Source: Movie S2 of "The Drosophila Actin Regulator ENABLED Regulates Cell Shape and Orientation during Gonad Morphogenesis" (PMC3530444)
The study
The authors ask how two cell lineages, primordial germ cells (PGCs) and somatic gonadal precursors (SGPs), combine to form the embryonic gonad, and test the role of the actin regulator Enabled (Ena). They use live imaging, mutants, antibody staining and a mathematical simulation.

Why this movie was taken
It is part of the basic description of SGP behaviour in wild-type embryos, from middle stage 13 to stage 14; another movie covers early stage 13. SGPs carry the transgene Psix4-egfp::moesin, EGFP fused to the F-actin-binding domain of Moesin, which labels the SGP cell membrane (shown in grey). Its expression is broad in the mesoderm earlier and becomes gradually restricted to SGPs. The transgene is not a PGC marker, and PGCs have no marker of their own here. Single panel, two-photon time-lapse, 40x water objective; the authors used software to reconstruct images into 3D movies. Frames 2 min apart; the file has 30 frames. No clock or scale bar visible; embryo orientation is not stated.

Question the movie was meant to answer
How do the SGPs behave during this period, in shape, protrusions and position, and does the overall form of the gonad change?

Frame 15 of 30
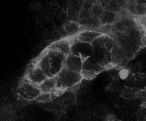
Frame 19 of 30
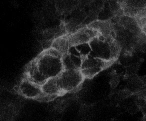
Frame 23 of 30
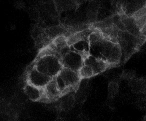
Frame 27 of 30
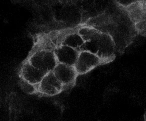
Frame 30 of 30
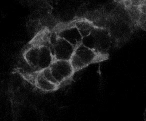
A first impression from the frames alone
One forked SGP process persists as a hub and becomes a multi-wall junction. Seen: a stalk with a forked tip (frames 12-16) becomes a star-like centre (17-20), then a vertex where walls of several compartments meet (23-30), while most other thin processes change within a few frames. Inference: a pioneer process may become a shared anchor to which other SGPs attach. Each frame appears to be one plane, so continuity of the same structure is likely but not proven.

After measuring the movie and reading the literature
Forked somatic process may become germ-cell wall junction
In one fly embryo, a branched extension of the gonad's support cells seems to stay in place for about half an hour and end near where several compartment walls meet, but the movie cannot prove it is one structure or that it anchors other cells.

What could not be shown comes first. The claim needs one structure followed in 3D from fork to vertex, a count of the cells involved, and a test of whether the hub holds its neighbours. None is possible in a single-plane movie with one label and no cutting. The 2D tracking that could be run did not join fork to vertex: one-to-one linking gives separate pieces at frames 11-13, 13-19 and 20-27, and looser linking also breaks.

What is seen is one process in one embryo. A bright stalk enters the dark half of the gonad by frames 9-11, is forked at 13-16, star-like at 17-20, and sits where walls meet at about 21-28. The stalk is scored in 22 of 23 frames, but upper and right arms come and go. Small patches around it match the next frame far better than other places do (0.86 against 0.37), though the rest of the gonad is equally stable (0.88). Most free ends nearby are brief: median 1 frame, 14 of 109 lasting 4 or more, against 6 for a hub prong tip. Missed detections inflate that contrast. The longest-lived junction is the stalk's base on the lower flank, not the hub.

The best reading is ordinary ensheathment (inference, about 65%). Somatic extensions fill the gaps between rounded germ cells, and a vertex forms where several meet. The stalk ends as the wall between two rounded compartments, and fixed gonads show such walls between marked germ cells. Germ cells are unmarked in the movie, so their identity is inferred. Focus drift could explain the whole sequence (about 20%). A pioneer anchor is possible (about 10%) but untested, and 0 of 2 other somatic-cell movies show a second example, although neither covers the same stage from an open start.

The paper already points to this process: arrows in Figure 5G-I mark it at 24, 26 and 32 minutes, and the text says such protrusions branch and connect into a meshwork. Figures 6, 7, 9, S1 and S2 do not follow it further. What is left is its apparent fate in the following 26 minutes, a small and uncertain addition. Related papers describe wrapping of germ cells or neural stem cells, and the passages read contain no pioneer anchor.

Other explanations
1) Pioneer or shared anchor: one SGP process is a scaffold to which others attach. For: 1 of 1 fork precedes the closed walls; the stalk is scored in 22 of 23 frames; its tip outlasts most free ends. Against: tracks break; upper and right arms are intermittent; 0 of 2 other movies repeat it. Cell number, attachment and force are untested: one label marks all SGPs and nothing is cut. About 10%.
2) Focus or tissue drift: different structures pass through the same place. For: images look like single sections, compartments appear and vanish, hub tracks break at 13 and 19-20 (5 px), whole-image shifts reach 3 px. Against: patch match 0.86 versus 0.37 elsewhere and steady stalk direction. About 20% as the main cause; the z data that would decide are not in the file.
3) Noise, compression, repeated or spliced frames. Against: brightness near gonad walls, every frame-to-frame difference is 7.7-13.4 grey levels, so no repeats. The fall in mean grey from 46 to 20 could be bleaching, lost background expression or drift, not separable here. Under 2%.

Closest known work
Nearest: PMC3530444 (source, opened): arrows the same process and says such protrusions branch and connect into a meshwork. Left as new: only its apparent fate after 32 min as a wall junction, in one embryo and with unproven identity.
PMC5127561 (opened, passages): SGP extensions ensheath PGCs from stage 13 and persist; fixed tissue, no single-process history.
PMC1885258 (opened, passages): live gonad imaging; passages found concern SGP and msSGP movement.
PMC6451344 (opened, passages): ovarian escort-cell extensions encapsulate germline cells; other stage and tissue.
PMC9411534 (opened, passages): cortex glia form chambers from a loose meshwork by growth and fusion; other tissue.
The E-cadherin/ensheathment paper cited as ref. 13 was not opened.

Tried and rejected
The blob track was rejected as proof of identity because it picks up nearby peaks and slides down the stalk at 27-30. Skeleton linking at 4 px lost the hub. Linking that let tracks share a vertex suggested that several other vertices lasted the full span. One-to-one linking shows that was inflated: the maximum is 14 frames, and only 6 of 93 tracks reach 8. I therefore withdraw the first report's statement that several junctions outlast the hub, and correct its stalk count (20 of 23) to 22 of 23. Ring-peak arm count was noisy and was replaced. Watershed counts depend on point placement. S1 and S3 lifetimes used the shared-vertex linking and differ in interval and image quality, so genotypes were not compared.

